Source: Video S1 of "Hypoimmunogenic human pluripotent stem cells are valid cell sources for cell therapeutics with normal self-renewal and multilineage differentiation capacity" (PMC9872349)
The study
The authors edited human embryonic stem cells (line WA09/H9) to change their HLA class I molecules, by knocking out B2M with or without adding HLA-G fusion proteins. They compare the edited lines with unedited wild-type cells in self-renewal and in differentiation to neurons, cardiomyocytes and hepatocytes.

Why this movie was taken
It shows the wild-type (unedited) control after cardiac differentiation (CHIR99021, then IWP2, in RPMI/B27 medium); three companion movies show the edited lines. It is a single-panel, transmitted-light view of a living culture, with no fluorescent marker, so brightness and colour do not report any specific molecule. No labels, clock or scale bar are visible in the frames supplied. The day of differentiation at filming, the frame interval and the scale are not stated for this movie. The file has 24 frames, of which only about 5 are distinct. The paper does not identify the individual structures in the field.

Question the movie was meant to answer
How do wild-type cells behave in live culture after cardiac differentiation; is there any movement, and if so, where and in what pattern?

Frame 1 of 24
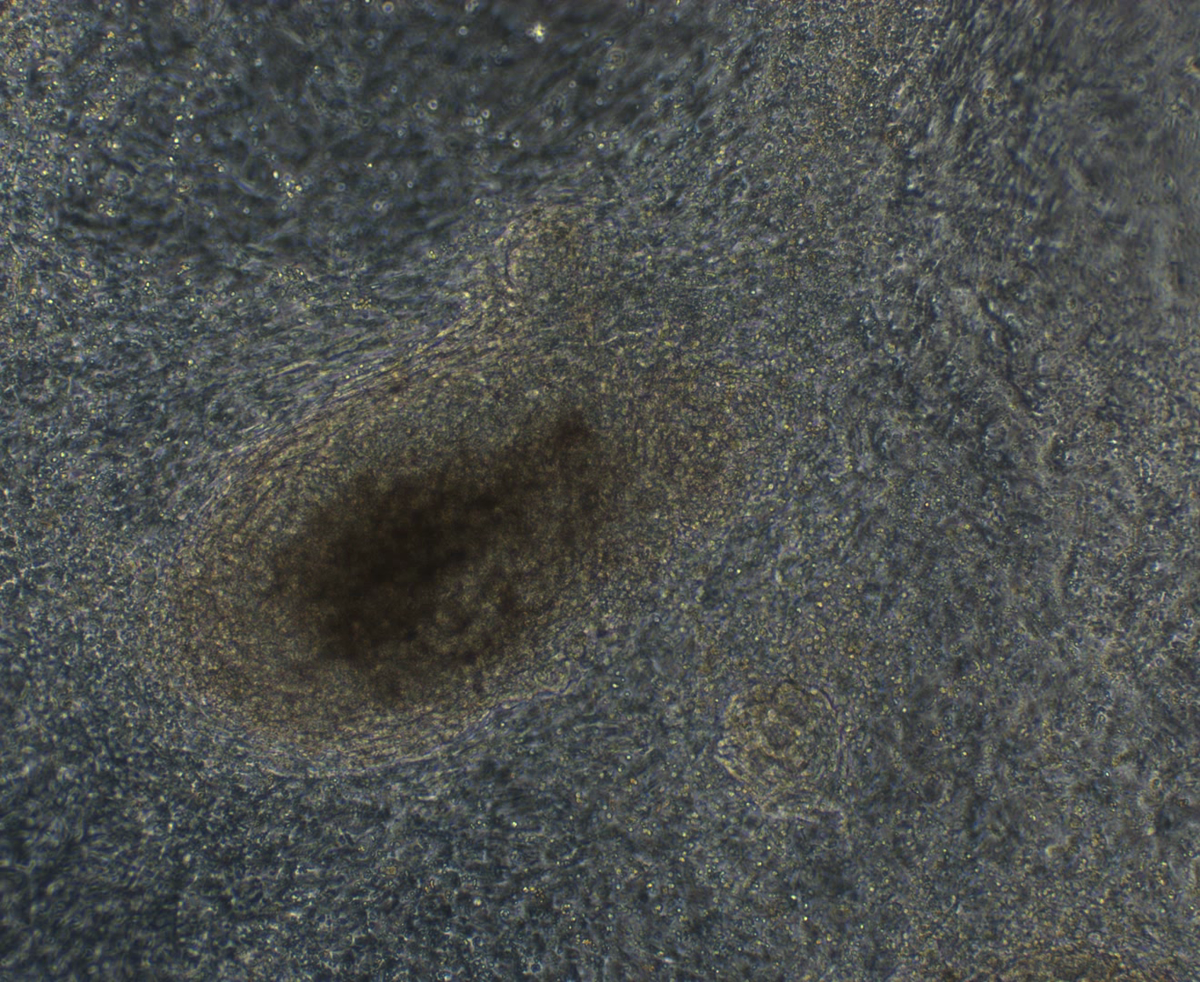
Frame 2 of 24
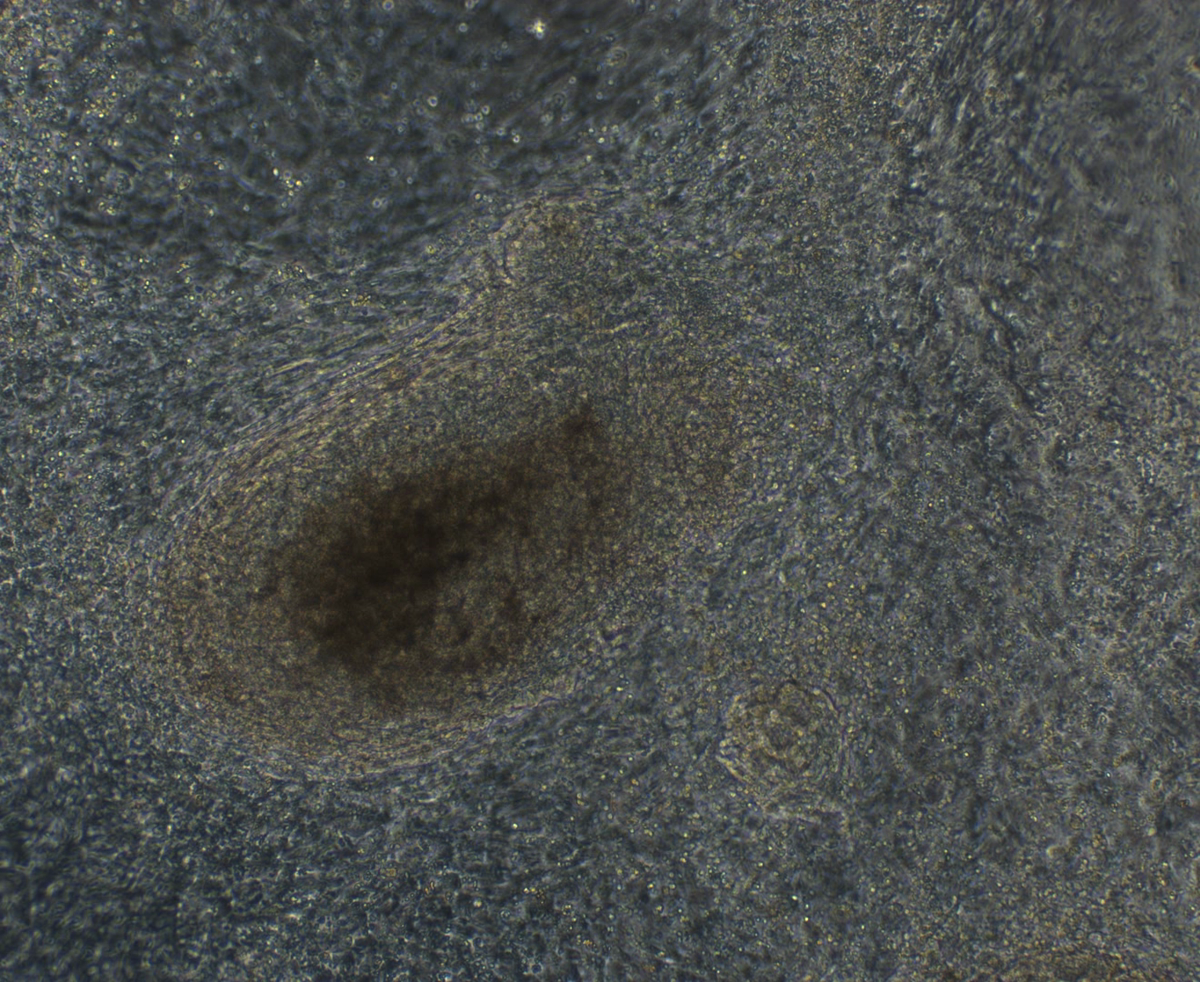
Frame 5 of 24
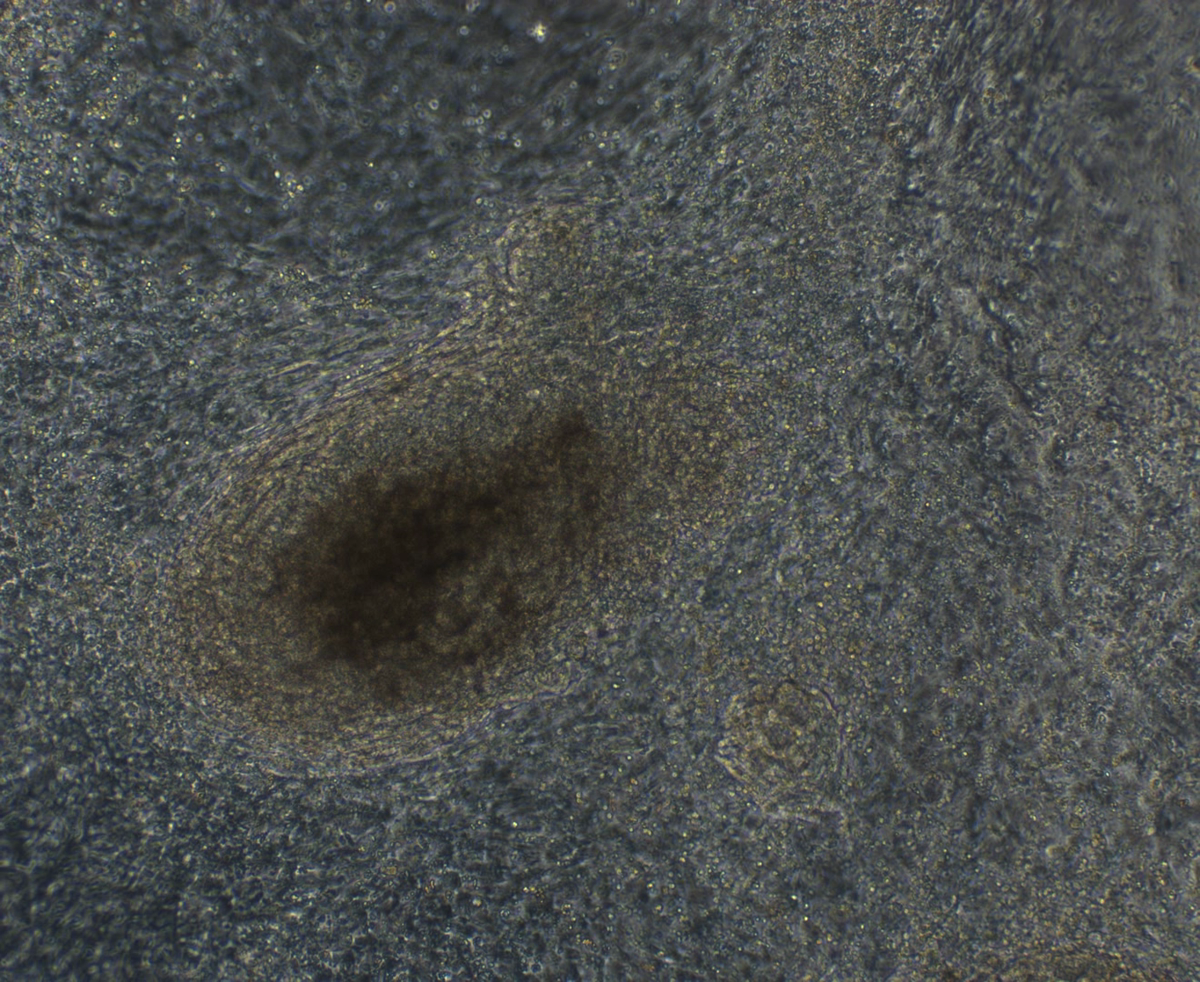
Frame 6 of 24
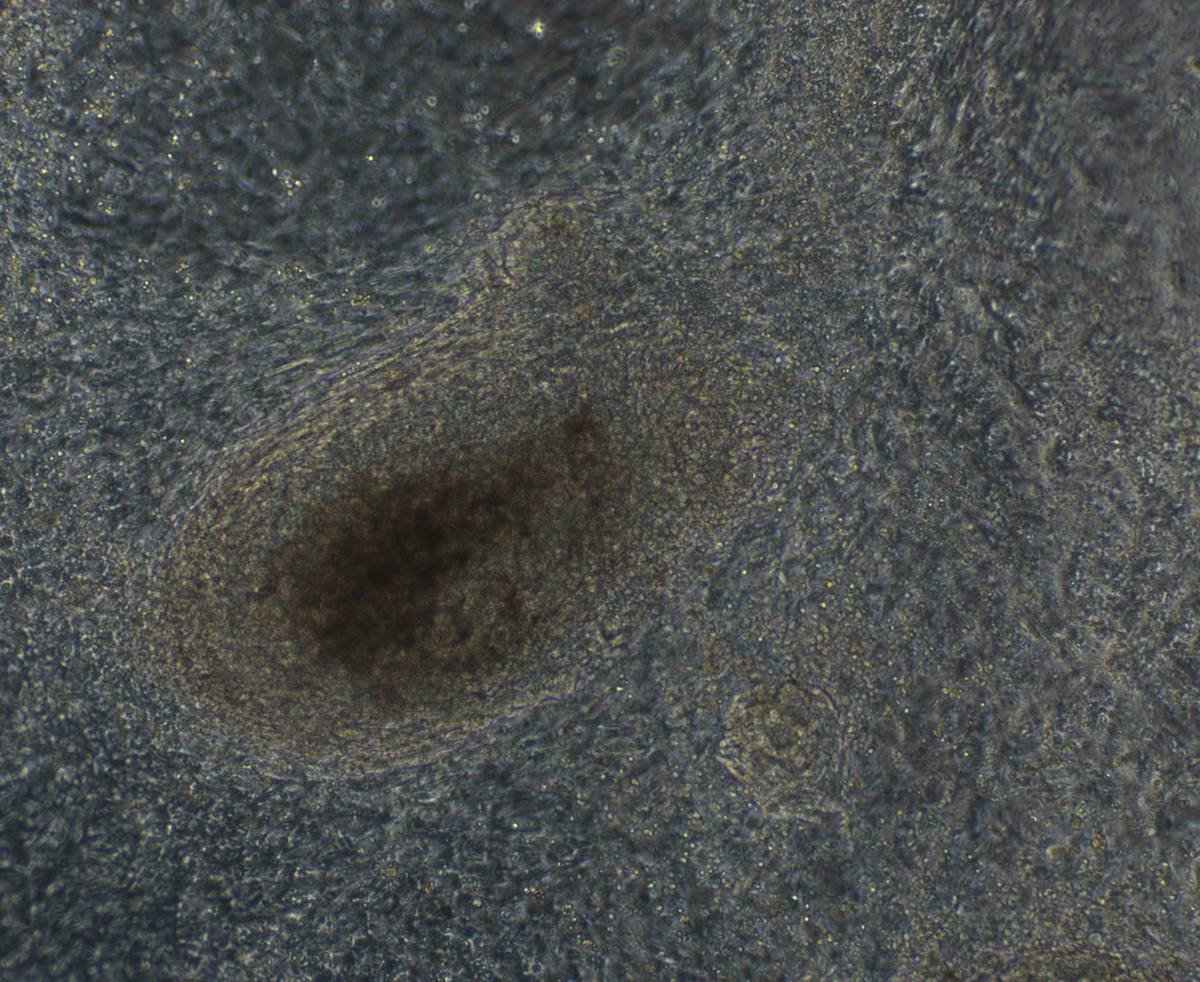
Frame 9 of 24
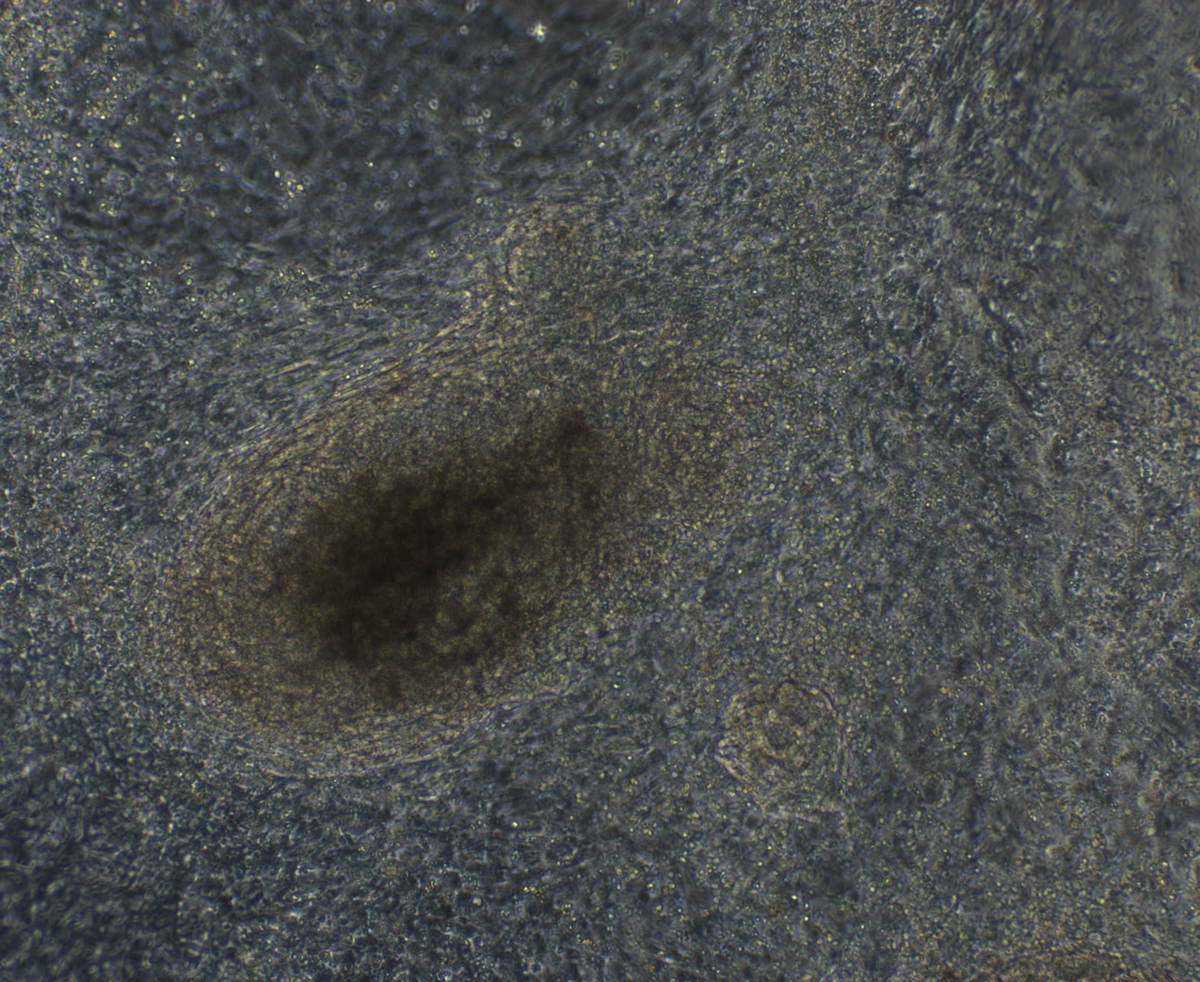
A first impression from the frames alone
A second contractile focus seems to pull out of step with the main mound. Seen (earlier notes, frames 22-23): the sheet moves toward a patch mostly outside the field while the main mound is nearly relaxed; in frame 24 both pull. The sheets supplied here show only a sliver of dense tissue at that edge, with the same texture as the mound rim. Established: separate cardiomyocyte clusters can beat independently when non-conducting cells lie between them. Inference: the sheet between the two foci transmits force but may not conduct impulses, so they would be coupled mechanically but not electrically. A stretch from one focus could then reach the other and influence its timing, which would be worth testing. One episode shows no rhythm.

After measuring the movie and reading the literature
Second patch pulls while the main mound rests
In one filmed dish of heart cells made from human stem cells, the tissue at the picture's edge is pulled once toward a second dense patch while the main beating mound is at rest, so the force comes from somewhere other than the mound, but one half-filmed pull cannot show the patch's rhythm or how the two are connected.

Some things cannot be tested here and limit every claim below: which cells make up the patch, whether they were electrically activated, whether they relax afterwards, and whether stretch affects timing. The film holds one pull, and it ends during the rise.

Heart-cell cultures from human stem cells form contractile clumps within a continuous sheet that moves whether or not its own cells contract. Is the bottom edge of this wild-type movie a second source of force, or only tugged by the large mound? It is a second source. At 5 of 5 mound beats tested before the event, all 12 corner blocks are drawn toward the mound. At frames 22 and 23 the mound is at 0.00 and 0.08 of a beat, yet 12 of 12 blocks move away from it, by up to 5.5 px near the dense fringe. The motion fades with distance and converges below the image. A stage shift would not do this. At frame 24 both pull, as the first reader reported.

Active contraction is the likeliest cause, but recoil of a patch losing its grip fits the same frames. For contraction: movie S2, from an edited line, has an edge focus that is displaced in frames 9 to 17 and 21 and releases between, while its mound is active in frames 1, 12, 13, 19 and 22. That is 1 of 3 other movies; S3 and S4 show none. Against: the patch in this movie creeps toward the edge from about frame 14 before the fast rise, some of that creep is shared by the whole field, and the S2 focus starts without one. I therefore do not treat the lead-in as established.

The claim of mechanical without electrical coupling is not supported. Independent pacemaking and intermittent conduction, documented across fibroblast bridges, both fit a single pull. The mound's next beat fell at its usual spacing, to within one frame, and published mechanical entrainment takes minutes.

The source paper says only that the cells beat; Fig. 3 contains no motion data. The supplementary document could not be read beyond its legend. Unsynchronized contractile centres with passive tissue between them are already described from the same kind of video measurement (PMC5583397). This is a real but ordinary example. A wider, longer, timed film with a calcium dye would show whether the patch beats at all.

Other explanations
1. Passive response to the main mound: about 3%. Opposite direction in 12 of 12 blocks with the mound at rest; 0 of 5 earlier beats tested gave it.
2. Stage drift or refocus: about 2% for the pull, since it fades to background and the lower left barely moves. Drift does contribute part of the small earlier creep. A real whole-field shift is detected by the same method in S2 at f9.
3. Detachment or recoil of the patch: about 15%. For: creep before the pull, multi-frame rise, no release filmed, source unseen. Against: an edge focus in S2 does release and pull again.
4. Conduction from the mound that is slow or usually blocked: about 25% as the timing mechanism if the patch is contracting. For: the pull begins two frames after the f20 beat. Against: none followed the f1, 5, 9 or 13 beats.
5. Earlier patch beats missed between frames: brief twitches cannot be excluded; a three-frame pull would have been seen.

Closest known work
NEAREST: PMC5583397 (opened, passages). Optical flow in hiPSC cardiomyocyte cultures separates contractile centres from passive tissue; early centres 'are not synchronized within a single microscopic field of view and beat at distinct frequencies which also frequently change in time', and later synchronize even across non-beating cells. Same: multiple foci, passive force transmission. Differs: longer recordings with foci inside the field. Left as new: only the slow creep before one pull, which is weak.
PMC13405318 (opened, passages): clusters form locally synchronous subgroups; distant ones tend to be asynchronous.
PMC3123623 (opened, passages): fibroblast-bridged cardiomyocytes gain, lose and recover synchrony; basis for rival 4.
PMC5797104 (opened, passages): mechanical entrainment, citing experiments taking about 15 min; the proposed stretch-timing idea is published and needs far longer than 24 frames.
PMC9299844 (opened, passages): complex motion despite identical action potentials; motion is not activation.
PMC8178324: opening only in search, not opened.

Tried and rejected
Mound-driven passive motion: rejected by direction and timing. Drift as cause of the pull: rejected, but part of the creep is shared by other regions, so the lead-in claim was reduced. Duplicate frames: none. Effect of the pull on mound timing: none seen at one-frame resolution. Lead-in as a repeated feature: came out against, absent in S2. First S2 trace used a contracted reference (f16); redone against relaxed f3; S2 local correlation falls to 0.42 in contracted frames, though the change is visible. Beats in seconds: not possible, no clock. Searches for sustained bouts or contraction-driven detachment: no match in titles and openings.

